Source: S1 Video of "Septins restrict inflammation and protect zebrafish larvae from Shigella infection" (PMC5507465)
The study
The authors inject the bacterium Shigella flexneri into the hindbrain ventricle, a fluid-filled brain cavity, of living zebrafish larvae 3 days after fertilization. They film the response of immune cells and test what septins, a family of cytoskeletal proteins, do in infection and inflammation.

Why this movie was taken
It is part of the basic description of the infection model, in a larva with no septin depletion, given a low dose of bacteria (at most about 3,000 CFU). The larva is double transgenic (mpeg1:G/U:mCherry x mpx:GFP): macrophages are red (mCherry) and neutrophils are green (GFP). The bacteria, S. flexneri M90T expressing Crimson, are shown in white. Single panel, confocal maximum intensity projection of sections 2 µm apart. Stated interval 1 min 30 s; about half of the file's frames are repeats. Clock at top right (h:min:s) runs from 0 to about 15 h 44 min; zero is 20 min after infection. Scale bar 50 µm. Ventricle walls are not labelled.

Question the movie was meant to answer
How do macrophages, neutrophils and bacteria behave and interact at the injection site over time, and what becomes of each?

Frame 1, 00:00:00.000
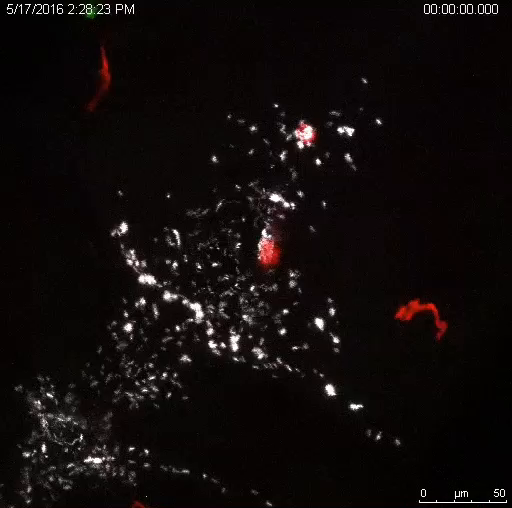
The hindbrain ventricle is a fluid-filled cavity lined by neuroepithelium that normally holds few leukocytes, so bacteria placed there must be met largely by phagocytes crawling in from surrounding tissue. At this age innate cells carry the defence: mpeg1-labelled macrophages, which patrol and engulf, and mpx-labelled neutrophils, fast responders that kill with granule enzymes and oxidants. *Shigella* has no flagella, but its type III secretion system lets it invade cells and, in mammalian macrophages, escape the phagosome and trigger pyroptosis. The movie tests which phagocyte contains the inoculum and which is destroyed by it.

Twenty minutes after infection, bacteria are still widely dispersed, most apparently outside labelled phagocytes. Single rods and small clusters fill the site, with some strung in lines that probably follow the ventricle lining or tissue folds. Macrophages have already made contact: one compact, rounded cell is studded with Crimson signal, suggesting it has taken up several bacteria, and a second has bacteria along one side, though a projection cannot separate engulfed from overlying ones. Two elongated macrophages at the periphery carry no obvious bacteria and have the stretched shape of migrating or tissue-resident cells. Neutrophils have barely arrived, with just one faint GFP signal at the margin.

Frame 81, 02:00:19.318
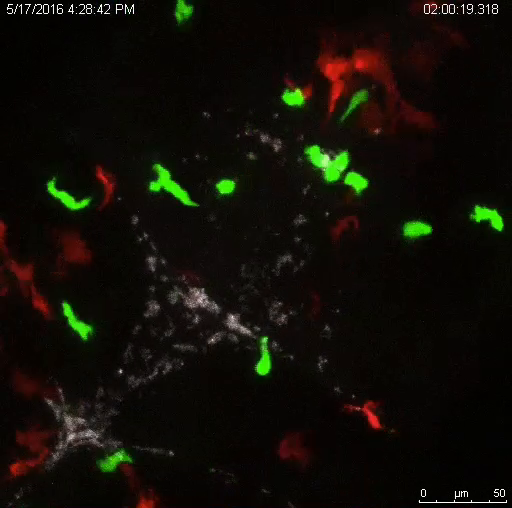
The inflammatory response has shifted from a few local macrophages to massed neutrophil recruitment. The first neutrophil was among the bacteria by 18 min, and about a dozen or more are now present, many elongated or tailed like crawling cells. They are probably following chemoattractants released by host tissue and bacteria. Macrophages also gather, mostly around the edges.

Infected macrophages are now dying. A rounded, bacteria-laden macrophage near the centre lost its mCherry between 1 h 30 and 1 h 33, while its Crimson stayed in place as a loose shell. No neutrophil had been on it for over half an hour. Loss this abrupt, with the cargo left behind, fits membrane rupture, as reported for *Shigella*-infected leukocytes in other zebrafish work [PMC3764221]. The compact upper macrophage hardly moved while other macrophages (27 min, 1 h 12 to 1 h 18) and a neutrophil (1 h 06) visited it. It kept its mCherry until neutrophils piled on from 1 h 36. By 1 h 48 part of its bacterial cluster was exposed with no mCherry around it, so it probably died during that contact. Neutrophils still hold the cluster, probably scavenging.

Scattered rods have become fewer and clumped, consistent with uptake or aggregation. Crimson outside neutrophils has fallen by more than half, although neutrophils cover under 3% of the field. Covering cannot explain this, but bleaching could, so killing is not established.

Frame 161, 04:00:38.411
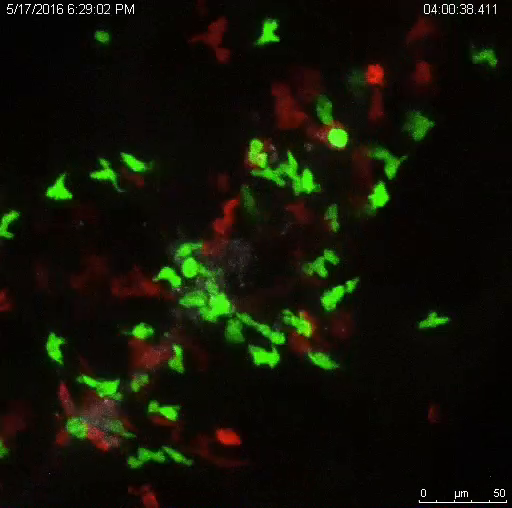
Recruitment has grown into neutrophil clustering on the bacteria, resembling swarming. The neutrophil count has more than doubled, and the cells massed in sequence: first around the upper bacterial cluster, by about 3 h, then on the central deposit, where a few scouts at 2 h 42 became a dense group by 3 h 42. In zebrafish wounds, clustered neutrophils recruit more by making leukotriene B4, triggered by contact with necrotic tissue [PMC7372224]; that relay probably operates here too, with dead macrophages as one possible trigger.

Macrophages have moved inward as well and crowd the lower-left deposit. The scattered bacteria have nearly vanished, leaving dim, diffuse Crimson beneath phagocytes. This fits uptake and degradation, though bleaching and overlying GFP also hide bacteria.

One neutrophil has apparently taken up the dead upper macrophage's bacteria. Changing neutrophils, joined by macrophages from about 2 h 36, handled that Crimson cluster until about 3 h, when a neutrophil with strong Crimson signal rounded into a smooth sphere against a macrophage. mCherry rimmed the sphere from about 3 h 15 to 3 h 27, suggesting the macrophage wrapped or tried to engulf it. After other neutrophils covered it, a smooth sphere with Crimson at one end re-emerged at 3 h 42, probably the same cell. Neutrophils may therefore be damaged by the bacteria they scavenge, although stacking in projection could mimic uptake.

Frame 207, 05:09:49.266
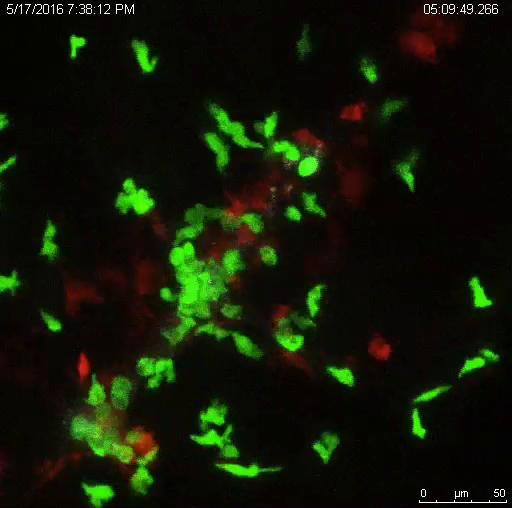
Neutrophil swarming has consolidated, and many cells have changed from crawling to holding position. In the central cluster, elongated cells gave way to a packed mass of rounded ones by about 4 h 48. The lower-left deposit, earlier crowded by macrophages, gained only a few neutrophils until a distinct cluster formed from about 4 h 36. Outside the clusters, neutrophils remain elongated and motile, so rounding is local to the bacteria. It could reflect arrest and phagocytosis or early death. Faint Crimson among dimmer, rounded neutrophils fits uptake, but projection cannot prove it.

The smooth, bright, spherical neutrophil at the upper site has shifted only about 25 µm in over an hour, showing no crawling shape and no fragmentation while motile neutrophils come and go around it, so it may be carried or pushed rather than migrating. It is probably damaged or dying, yet still retains its GFP, beside Crimson puncta that persist. Macrophages still thread between the upper and central groups, perhaps clearing debris.

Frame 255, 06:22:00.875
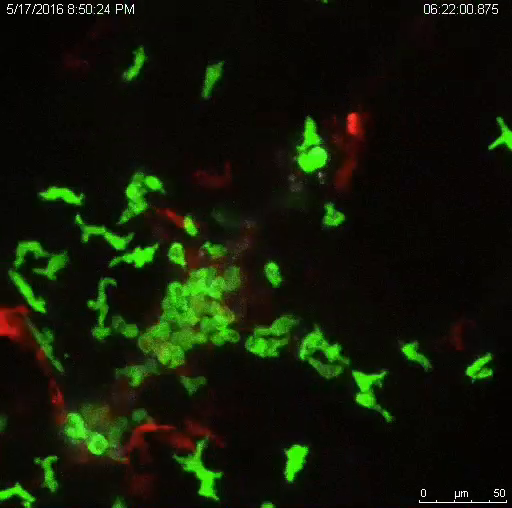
The central neutrophil swarm is being sustained rather than resolving, even as the cells around it come and go. The cluster stays a packed mass of mostly rounded neutrophils and spreads toward the lower-left deposit. Between about 5 h 34 and 6 h 10, neutrophils form a broken chain linking the two sites; by 6 h 22 that link has thinned and the lower-left group has shrunk to a few bright, ring-like cells among dimmer ones. The dark centres could be large phagosomes or nuclei, and the dimming could mean GFP loss from dying cells or a change in depth.

mCherry mingles with the central swarm from about 5 h 34, so macrophages are probably threading through it or engulfing neutrophils, though projection cannot separate these. By 6 h 22 several macrophages are stretched along the edges.

The smooth, spherical neutrophil has now persisted over two hours, so it is not lysing quickly; another neutrophil touches it at 6 h 22. Crimson puncta remain beside it, largely uncovered, so neutrophil numbers do not simply match visible bacteria.

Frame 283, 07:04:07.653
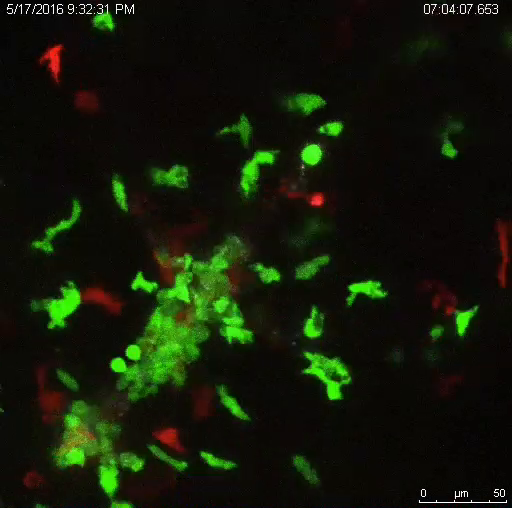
The swarm is still being fed, but its core increasingly looks like cells that have stopped exchanging. The central neutrophils now form a longer, tighter mass reaching toward the lower-left deposit, with dimmer, grainier GFP and blurred cell outlines. Bright, branched neutrophils keep crawling past: several lined the gap between the two sites at 6 h 55 but had mostly gone by 7 h 04. The lower-left cluster has refilled, so its earlier shrinkage was temporary.

mCherry has stayed within the central core since about 6 h 37 and also mixes with the lower-left cluster. Macrophages are probably embedded there, perhaps engulfing spent neutrophils, though stacking in projection remains possible.

Two smooth, bright spheres have just appeared at the swarm's edge at 7 h 04. They resemble the spherical neutrophil at the upper site, but that cell has stayed round for hours, whereas these are too new to tell dying cells from motile ones that have briefly rounded. The older sphere remains intact despite repeated neutrophil visits. A compact macrophage has shifted from its side to just beneath it, near the remaining faint Crimson, without visibly engulfing it.

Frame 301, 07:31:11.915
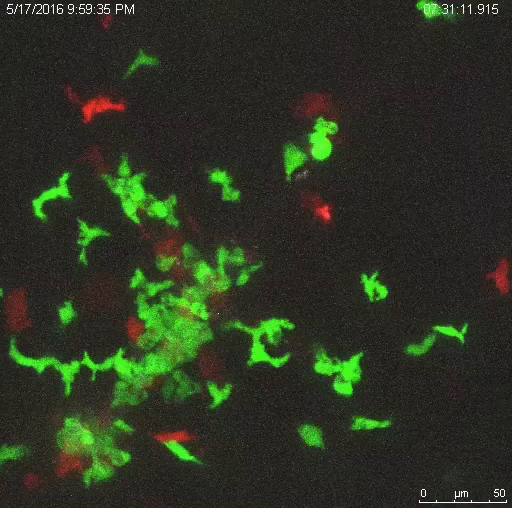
The swarm keeps a stable core while its rim turns over quickly. Neutrophils remain packed in the lower central mass, with macrophage mCherry still mixed in, but the upper part has loosened into separate, irregular cells. Around it, branched neutrophils form short-lived chains: one reaches out from the core at 7 h 19 and is gone by 7 h 25, and another joins its opposite side by 7 h 31. Such contacts could be cells streaming in or leaving; probably local cues from damaged neutrophils or bacteria keep the rim active. The lower-left cluster also persists with macrophages.

Neutrophils repeatedly visit the old spherical neutrophil, surrounding it at 7 h 22 and pressing against it again at 7 h 31, yet it stays intact. Crimson puncta remain beside it without obvious expansion, suggesting containment rather than proven clearance; the raised background at 7 h 31 makes brightness comparisons unreliable.

The two spheres at the swarm's edge were gone by 7 h 07, so they were probably motile cells that rounded briefly, unlike the old sphere.

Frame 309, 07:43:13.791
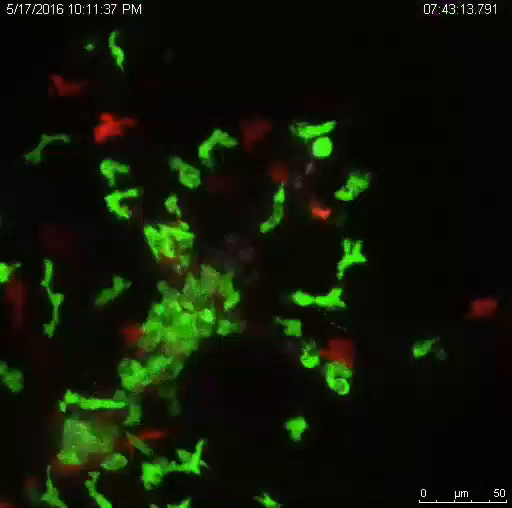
The swarm holds its core while neutrophils around it keep reorganising within minutes. The loose group above the core has broken into separate cells by 7 h 37, several of them elongated between the core and the old spherical neutrophil. By 7 h 43 a compact knot mixed with mCherry has formed just above the core. The chain seen at 7 h 31 has also gone, so these are temporary alignments of motile cells, probably guided by competing local attractants. The packed core and lower-left cluster retain macrophage signal, without resolved engulfment.

A macrophage now abuts ring-like neutrophils well away from the core; this could be contact or the start of uptake. The spherical neutrophil stays intact with another neutrophil against it, and Crimson puncta persist nearby without clear expansion. Faint, rounded greyish profiles beside the upper core lie where dim Crimson has lingered since about 4 h, so they are probably not new arrivals. They could be phagocytes holding degraded bacteria or cells that have lost their reporter, and they stand out now partly because the background has darkened.

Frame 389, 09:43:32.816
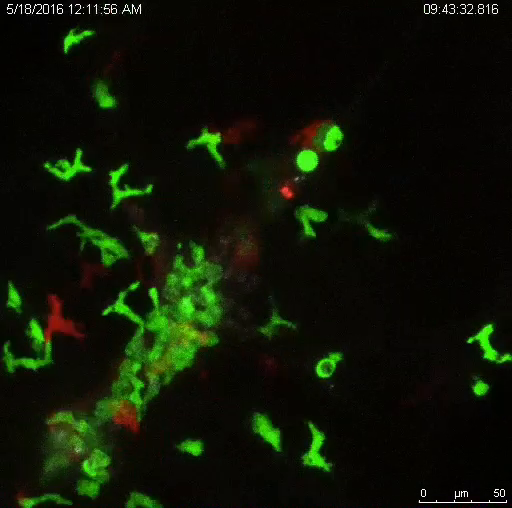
The swarm is now tightening rather than growing, though it hasn't resolved. The compact knot above the core had loosened by 8 h 01, and the core became a narrower band of rounded neutrophils reaching toward the lower-left deposit. By 9 h 43 its upper end has gaps between cells, so loss there may be outpacing entry, by departure, death or uptake. Branched neutrophils still arrive and leave. Macrophage mCherry overlaps the core strongly at 8 h 25 and remains, fitting clearance of spent neutrophils without proving it.

The spherical neutrophil remains intact; by 9 h 43 a macrophage and a rounding neutrophil lie beside it. The macrophage near the Crimson puncta was still moving at 8 h 01 to 8 h 25, and a neutrophil touched it soon after. From about 8 h 50 it has been a small, nearly stationary body, contracted to roughly two-thirds of its earlier area, probably damaged or dying. The puncta haven't visibly expanded.

The greyish profiles beside the core have persisted for two hours, making a passing background effect unlikely; they may be cells that lost their reporter or hold degraded bacteria.

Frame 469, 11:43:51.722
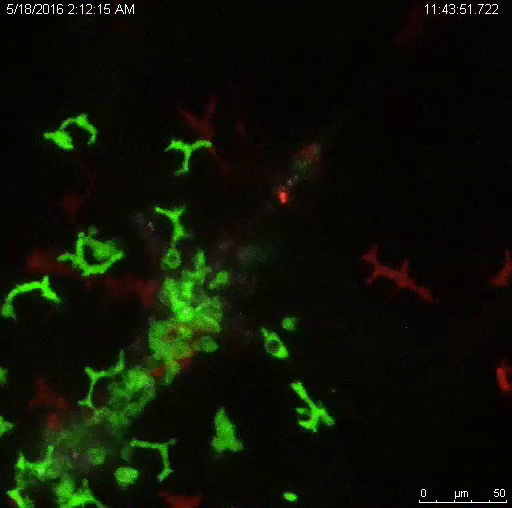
The long-lived spherical neutrophil has finally been lost. It was still smooth and bright at 11 h 05, its edge had blistered by 11 h 08, and by 11 h 14 only a faint, speckled GFP ghost remained within the same outline. Over seven hours of stability followed by loss in about 9 minutes suggests that its membrane ruptured and spilled GFP. mCherry lay along one side of the cell throughout without enclosing it, so whole-cell engulfment looks unlikely as the cause, although the neighbouring macrophage may take up remnants. The neutrophil that rounded beside it at 9 h 43 had become irregular by 10 h 02, so it was probably visiting rather than dying. The Crimson puncta and contracted macrophage remain, without visible bacterial expansion.

The swarm persists: its link to the lower-left deposit thinned at 10 h 26 and 11 h 02, then refilled, while branched neutrophils continued to turn over. Macrophage mCherry still lines and enters the core, consistent with ongoing clearance.

A ring-shaped neutrophil outside the swarm repeatedly elongates, so a dark centre needn't mean death; it may be a large vacuole or phagosome.

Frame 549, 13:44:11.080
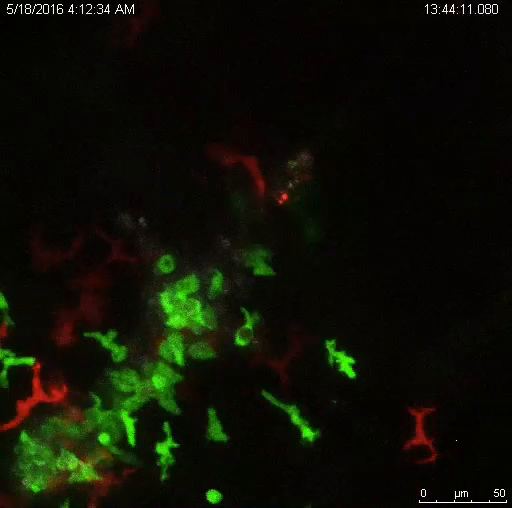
The swarm is beginning to break up from its upper end. It was still continuous at 12 h 26, but by 13 h 02 a gap had opened below the upper cluster. By 13 h 44 that cluster is smaller, the middle has loosened into separate, partly elongated neutrophils, and the lower-left group remains dense. Some neutrophils are probably departing as local attractants decline, while others die or are engulfed. mCherry and GFP overlap repeatedly in the lower-left group from 12 h 44, which fits macrophage clearance of neutrophils without resolving it.

The contracted macrophage has shrunk into a few bright mCherry dots, strengthening the case that it died and fragmented. Another macrophage stretches toward it at 13 h 44. The adjacent Crimson and the lost neutrophil's speckled remnant persist without expansion, so there is still no sign of bacterial outgrowth, though residual Crimson doesn't show viability.

The ring-shaped neutrophil outside the swarm crawls to its rim, confirming it is alive; another ring-shaped cell above the core has stayed put for two hours, perhaps arrested or dying.

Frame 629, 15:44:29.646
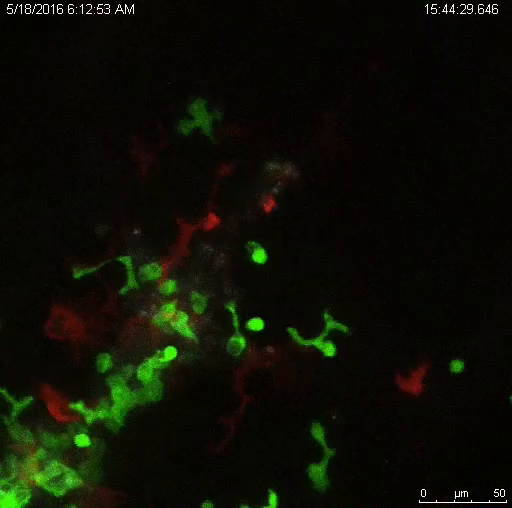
The swarm keeps shrinking from its upper end, so loss of neutrophils now exceeds recruitment there, but inflammation hasn't resolved. The upper cluster dwindles gradually to a few cells by 15 h 44. mCherry lies at its base from about 14 h 14 and overlaps GFP within it from 15 h 17, suggesting macrophage clearance; departure or GFP loss could also contribute. The middle band stays packed with rounded, slow neutrophils, and the lower-left group remains dense. Branched neutrophils still roam widely, some visiting the upper Crimson deposit around 14 h 26, so cues persist.

Several smooth, bright spherical neutrophils are present at 15 h 44. They may be dying, but earlier spheres proved transient. The ring-shaped, tailed neutrophil has held its place at the rim while repeatedly reshaping its tail: anchored, but alive.

A macrophage curls around the upper debris at 14 h 44, and later macrophage processes stretch from there toward the core, probably scavenging. The dead macrophage's mCherry remnant persists. Crimson stays faint and confined to the end, indicating no visible outgrowth; sterility remains unproven.

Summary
The hindbrain ventricle holds few resident leukocytes, so its defence depends on phagocytes crawling in. At time zero (20 min after infection), dispersed *Shigella* met a few macrophages, one apparently laden with bacteria. A second laden macrophage lost its mCherry abruptly between 1 h 30 and 1 h 33, leaving its bacteria in place, and the first lost its mCherry by 1 h 48, after neutrophils piled onto it. A dozen or more neutrophils had arrived by 2 h. Neutrophils then massed on bacterial deposits, first at the upper site (about 3 h), then centrally (3 h 42), while scattered Crimson nearly vanished. By 5 h 09 many were rounded and packed, probably arrested while engulfing bacteria or becoming damaged. The core persisted for hours while branched neutrophils turned over around it; relayed leukotriene B4, shown in zebrafish wounds [PMC7372224], may have sustained this. Macrophage mCherry mixed with the swarm, fitting clearance of spent neutrophils. Neutrophil area held a plateau from about 5 h to 9 h 30. The core narrowed by 9 h 43 and broke up from its upper end around 13 h. By 15 h 44 neutrophil area had more than halved, though GFP dimming could contribute, and inflammation was reduced but unresolved.

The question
The movie answers much of this. Macrophages contact bacteria first (0 h), and bacteria-laden macrophages die (from 1 h 30). Neutrophils gather on one dead macrophage's bacteria and cluster on the other deposits (1 h 36 to 5 h 09), and the swarm later shrinks (13 h 44 to 15 h 44). Neutrophils scavenging dead infected macrophages is known from other zebrafish *Shigella* work [PMC3764221]; here a rounded neutrophil with Crimson signal at about 3 h fits that role. Bacteria go from widespread to faint, confined deposits without outgrowth, unlike this study's high-dose movie, where bacteria spread as neutrophils disappear. This is consistent with neutrophil uptake and killing, but bleaching, GFP overlap and projection leave viability unknown. Another macrophage probably died later, stopping by about 8 h 50 and reduced to mCherry dots by 13 h 44. Some neutrophils probably die too, one lost at about 11 h 08, while many remain motile. Macrophage engulfment of neutrophils is suggested, not resolved.

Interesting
A neutrophil that had probably taken up a dead macrophage's bacteria stayed smooth and spherical for seven to eight hours, then lost its GFP within about 9 minutes, leaving a ghost in place. This looks like slow death ending in rupture. I am confident of the ending but less sure that the sphere of 3 h is the one followed from 3 h 42; a membrane-impermeant DNA dye, a caspase reporter and unprojected stacks would test both.

The swarm persisted for hours after most visible Crimson had faded, and some remaining Crimson drew only intermittent visits. Dead macrophages and damaged neutrophils may sustain recruitment more than bacteria do. I am moderately confident of the mismatch, since dim bacteria may be hidden. Blocking leukotriene B4 signalling after the swarm forms, alongside a bacterial viability reporter, would test this.

A ring-shaped neutrophil kept reshaping its tail yet held its place at the swarm's rim after about 13 h. It could carry a large phagosome or vacuole that limits migration. I am confident it was alive, but unsure what the dark centre is; membrane and acidity reporters with single-cell tracking could identify it.

